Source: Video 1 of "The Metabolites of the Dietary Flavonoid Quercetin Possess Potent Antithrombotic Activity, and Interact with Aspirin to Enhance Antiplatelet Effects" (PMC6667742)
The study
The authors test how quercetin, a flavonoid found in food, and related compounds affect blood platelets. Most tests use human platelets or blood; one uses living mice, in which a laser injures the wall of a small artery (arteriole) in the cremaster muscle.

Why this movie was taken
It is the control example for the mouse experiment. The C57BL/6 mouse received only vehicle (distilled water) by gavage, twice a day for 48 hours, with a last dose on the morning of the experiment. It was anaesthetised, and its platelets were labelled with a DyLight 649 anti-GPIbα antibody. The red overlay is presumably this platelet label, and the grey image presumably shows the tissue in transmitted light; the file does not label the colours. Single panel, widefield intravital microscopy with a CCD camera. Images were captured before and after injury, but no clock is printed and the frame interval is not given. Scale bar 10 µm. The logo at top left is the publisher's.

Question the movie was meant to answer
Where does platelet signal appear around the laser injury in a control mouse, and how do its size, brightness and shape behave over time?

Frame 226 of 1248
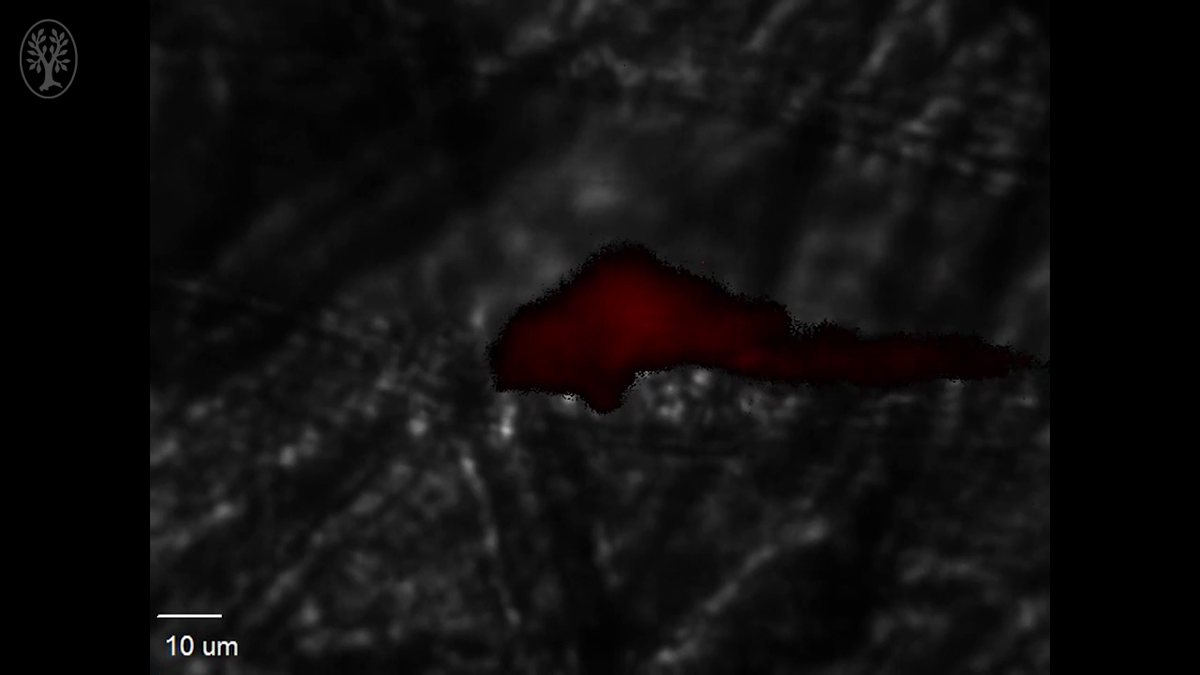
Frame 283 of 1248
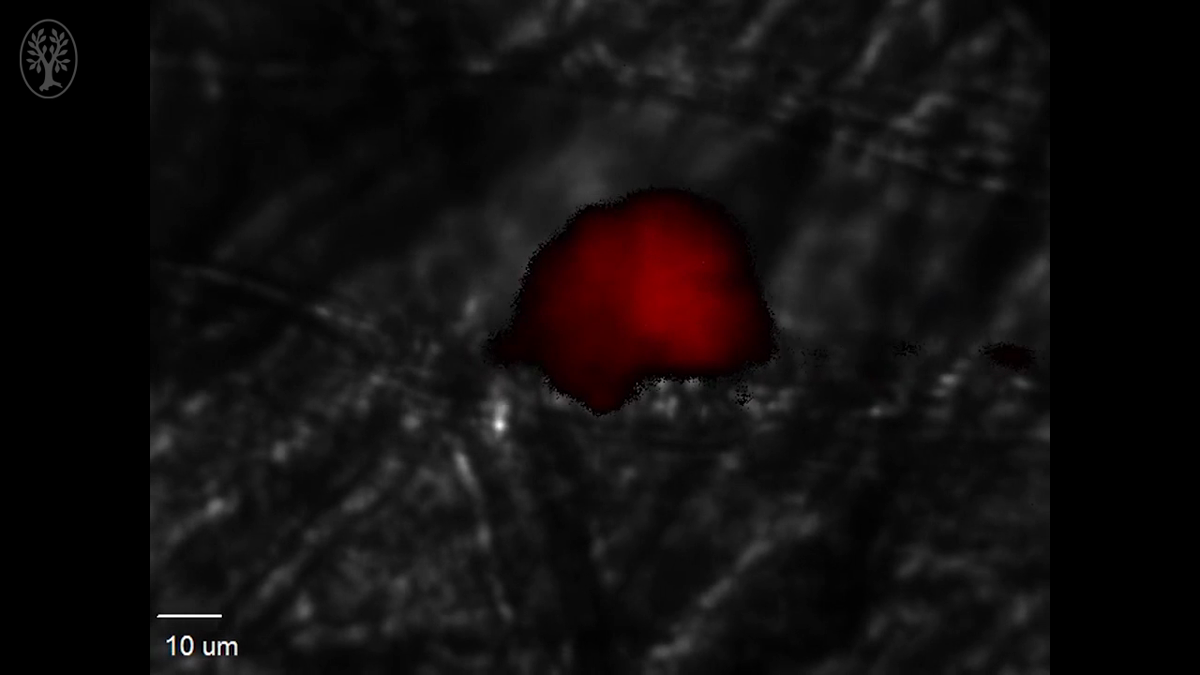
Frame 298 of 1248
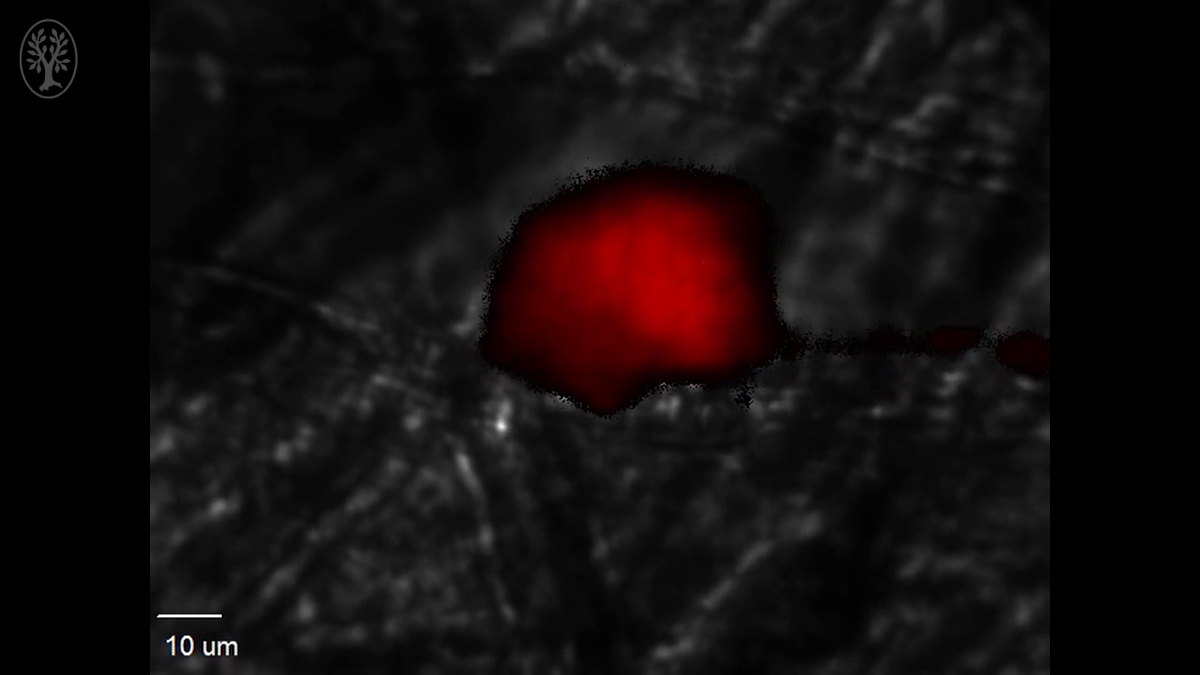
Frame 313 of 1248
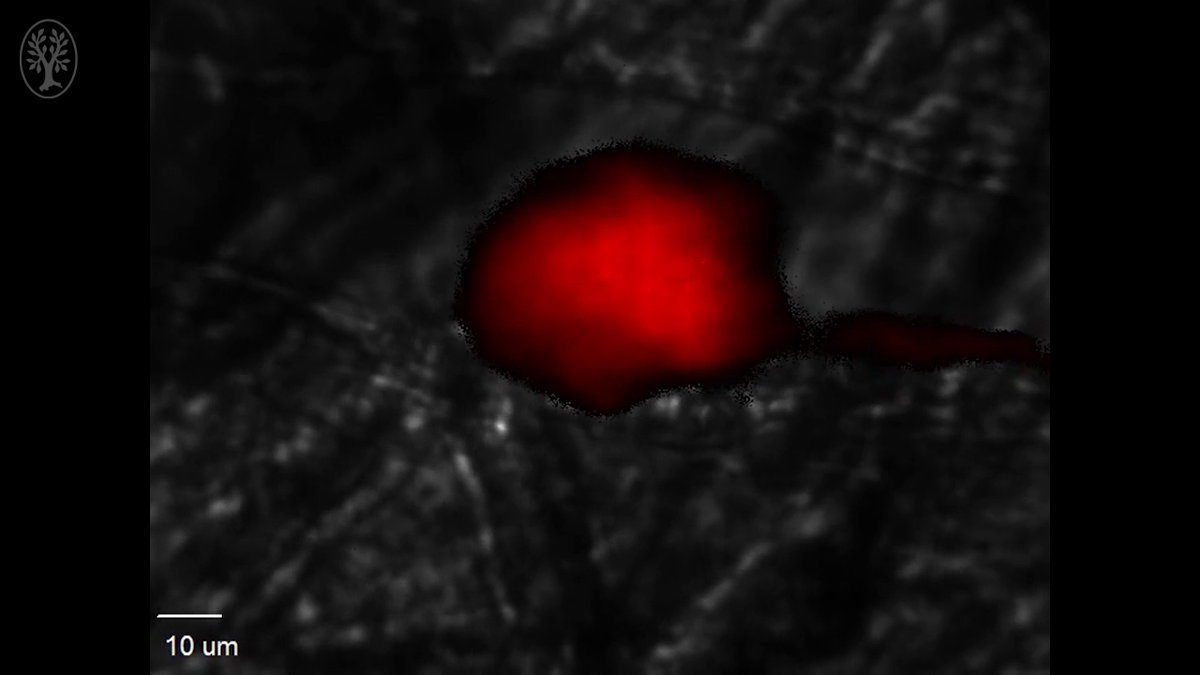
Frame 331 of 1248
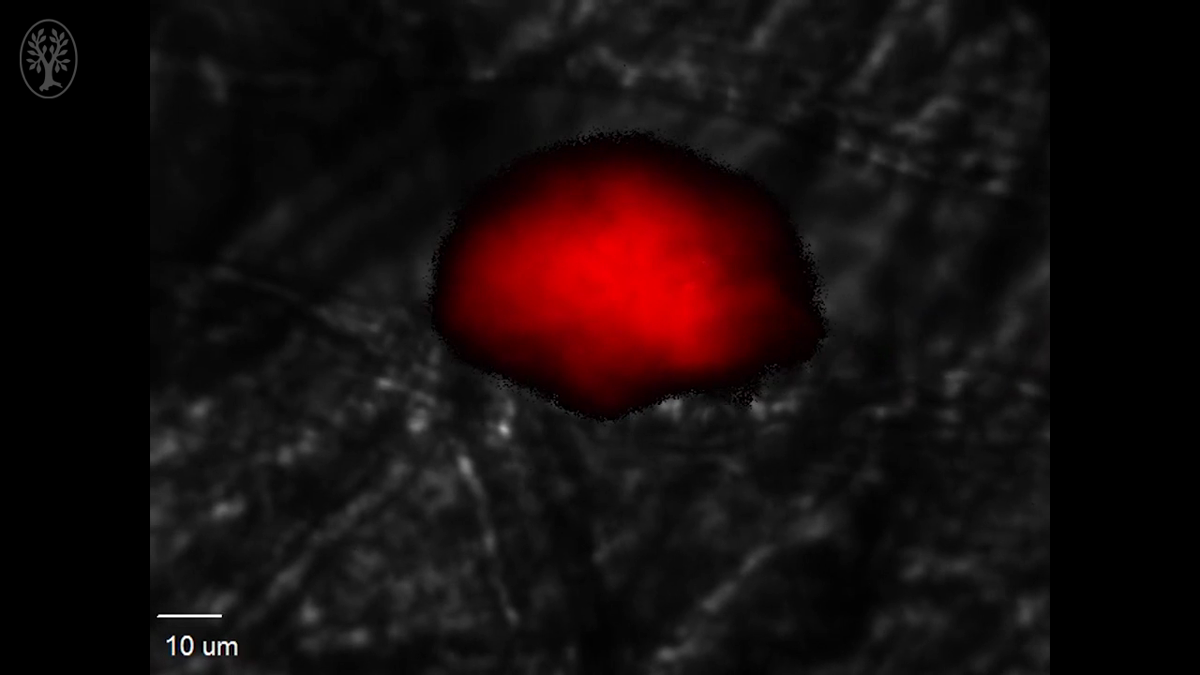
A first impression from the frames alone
The second growth wave makes a larger, better-retained thrombus than the first, and it grows after the vessel has narrowed. Seen: the first mass (frame 172) is largely swept away by 226-250. The remnant then regrows and exceeds it in height and brightness by about 424-439, and much of the second mass persists. Most of the flank narrowing is complete by about frame 283, before most of this second growth. Inference: constriction may create a sheltered pocket or slow total flow, or the remnant from wave one may be a more adhesive and procoagulant seed than the fresh wound. This would make first-wave shedding a priming step rather than simple failure. One vessel shows the order of events, not a cause.

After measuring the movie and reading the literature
Clot sheds, then regrows larger between narrowed flanks
In 1 of 1 untreated-control movies the first platelet clot mostly washed away and the remnant then grew 3.6 times brighter while the artery narrowed on both sides of the wound; whether narrowing helped is untested, and the paper's own averaged curve already shows the small-then-large pattern.

No test of cause could be run: it would need vessels kept dilated, flow, and activation labels. What follows is the order of events in one control vessel, plus one treated vessel that behaves differently.

After the laser wound the first platelet mass peaks near frame 190, is drawn out downstream and lost. By frame 247 only 8% of its signal is left, and fragments can be seen leaving. The grey image does not step in brightness there, so this is shedding. A remnant at the wound regrows, with sub-peaks at frames 352 and 439, to 3.6 times the first signal and 1.7 times its area.

The second mass is not built much faster: 94k units per frame against 68k. It mainly goes on longer without a collapse. Sixty frames after the peak it keeps 49%, against 10% for the first. Yet at the last frame 90% of its signal and 76% of its area are gone, so 'better retained' holds over tens of seconds only.

The artery narrows on both sides by roughly 30-40%; a second tracker agrees on direction and order but gives less movement. At frame 283, 59-88% of narrowing is complete with the signal at 20% of its maximum, so the reader's order is right. But narrowing starts around the injury, and 45-82% of it was present when the first mass collapsed. The same constriction accompanied loss and then growth. Opposite the wound the upper wall hardly moves, which would allow a sheltered pocket but does not show one.

The isoquercetin movie sheds to 3% of its first peak and regrows to only 53%, and its walls do not narrow lastingly. A larger second wave is therefore seen in 1 of 2 movies and narrowing in the same one. Drug, vessel and wound all differ.

The paper plots the main event. Fig. 5F, the median over all vehicle thrombi, has a small peak near 76 s, a dip, then larger peaks near 125 and 163 s; the isoquercetin median also has a larger later peak, unlike its movie. Fig. 5G shows this very vessel. The nearest paper opened, PMC6434988, describes a first phase to 45 s and a separate growth phase; PMC6899896 treats shedding as normal in this model. Narrowing is not mentioned in the source, and I found no paper tying it to regrowth.

Best reading: known multi-phase kinetics with constriction in parallel. What remains new is only the co-timing, in one vessel.

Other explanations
1) Narrowed flanks shelter the remnant or slow flow, so wave two is kept (about 0.12 as the main cause). For: 59-88% of narrowing precedes most regrowth; the upper wall opposite the wound moves 4 px or less to frame 580 (though its strip includes still tissue), so the wound may lie in a wider pocket; the treated vessel does not narrow lastingly and its first wave is largest. Against: collapse came with 45-82% of narrowing already done; n=2 vessels, confounded by drug; flow not measurable; narrowing could raise shear; the isoquercetin median in Fig. 5F also has a larger later peak, though this says nothing of diameter.
2) The remnant is a primed, procoagulant seed (about 0.3, overlaps with the best explanation). For: regrowth starts on the remnant at x about 600. Against: the wound lies under it, so the two cannot be separated; no label.
3) Constriction is a result of the laser or of thrombus mediators, not a cause of regrowth (about 0.5 as source of the narrowing). For: it starts near the injury. Not separable.
4) Focus, motion or display artefact (under 0.05). The tissue shifts about every 200 frames in the treated movie, with smaller sideways shifts here; regrowth is 45-fold, and peaks at 352 and 439 do not match shifts near 283 and 502. In the treated movie the rise peaking at frame 538 overlaps such a shift, so that later peak is less certain.

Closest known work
Nearest: PMC6434988 (opened in passages): cremaster laser injury, anti-GPIb label; phase I up to 45 s, a phase II growth, phase III decline after about 100 s; without HSP47 phase I is unaltered and II reduced. Same phase structure as here (first peak and trough within about 48 s of injury, then main growth). Differs: the passages read mention no deep collapse and no narrowing. Left as new: only the co-timing of flank narrowing with collapse and regrowth, in 1 vessel.
PMC6899896 (opened in passages): calls shedding normal in this model and counts large emboli; stability compared with and without hirudin. No diameter or second-wave analysis in passages read.
PMC13004377 (opened in passages): growth, shrinkage, stabilisation from confined thrombin and an ADP burst. Same late decline; vessel of fixed diameter.
PMC6191445 (opened in passages): shear-activated NO-cGMP speeds thrombus dissolution; relevant as narrowing changes shear; no constriction-regrowth link in passages read.
Searches for constriction with laser thrombi found no match; they cover open titles and abstracts only.

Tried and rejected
First red mask included scale bar and logo, redone. First wall tracker slid onto tissue bands, discarded. Anchored tracking still jumps between lines at x=230 and 950; anchors were read by eye, so percentages are approximate. Strip-following tracker gives smaller wall movement in the main movie. Treated-vessel shifts disagreed at frames 900 and 1246; a check follows each wall in steps and finds no lasting narrowing (late wall separation 4-10 px wider, transient narrowing up to about 8 px). A check put the main movie's tissue shift at -10 px at frame 700 with poor correlation (0.64), so the still-tissue claim stops at 580. Brightness step at 247 rejected. Failed scripts: checks (part) and 21, replaced by a check.

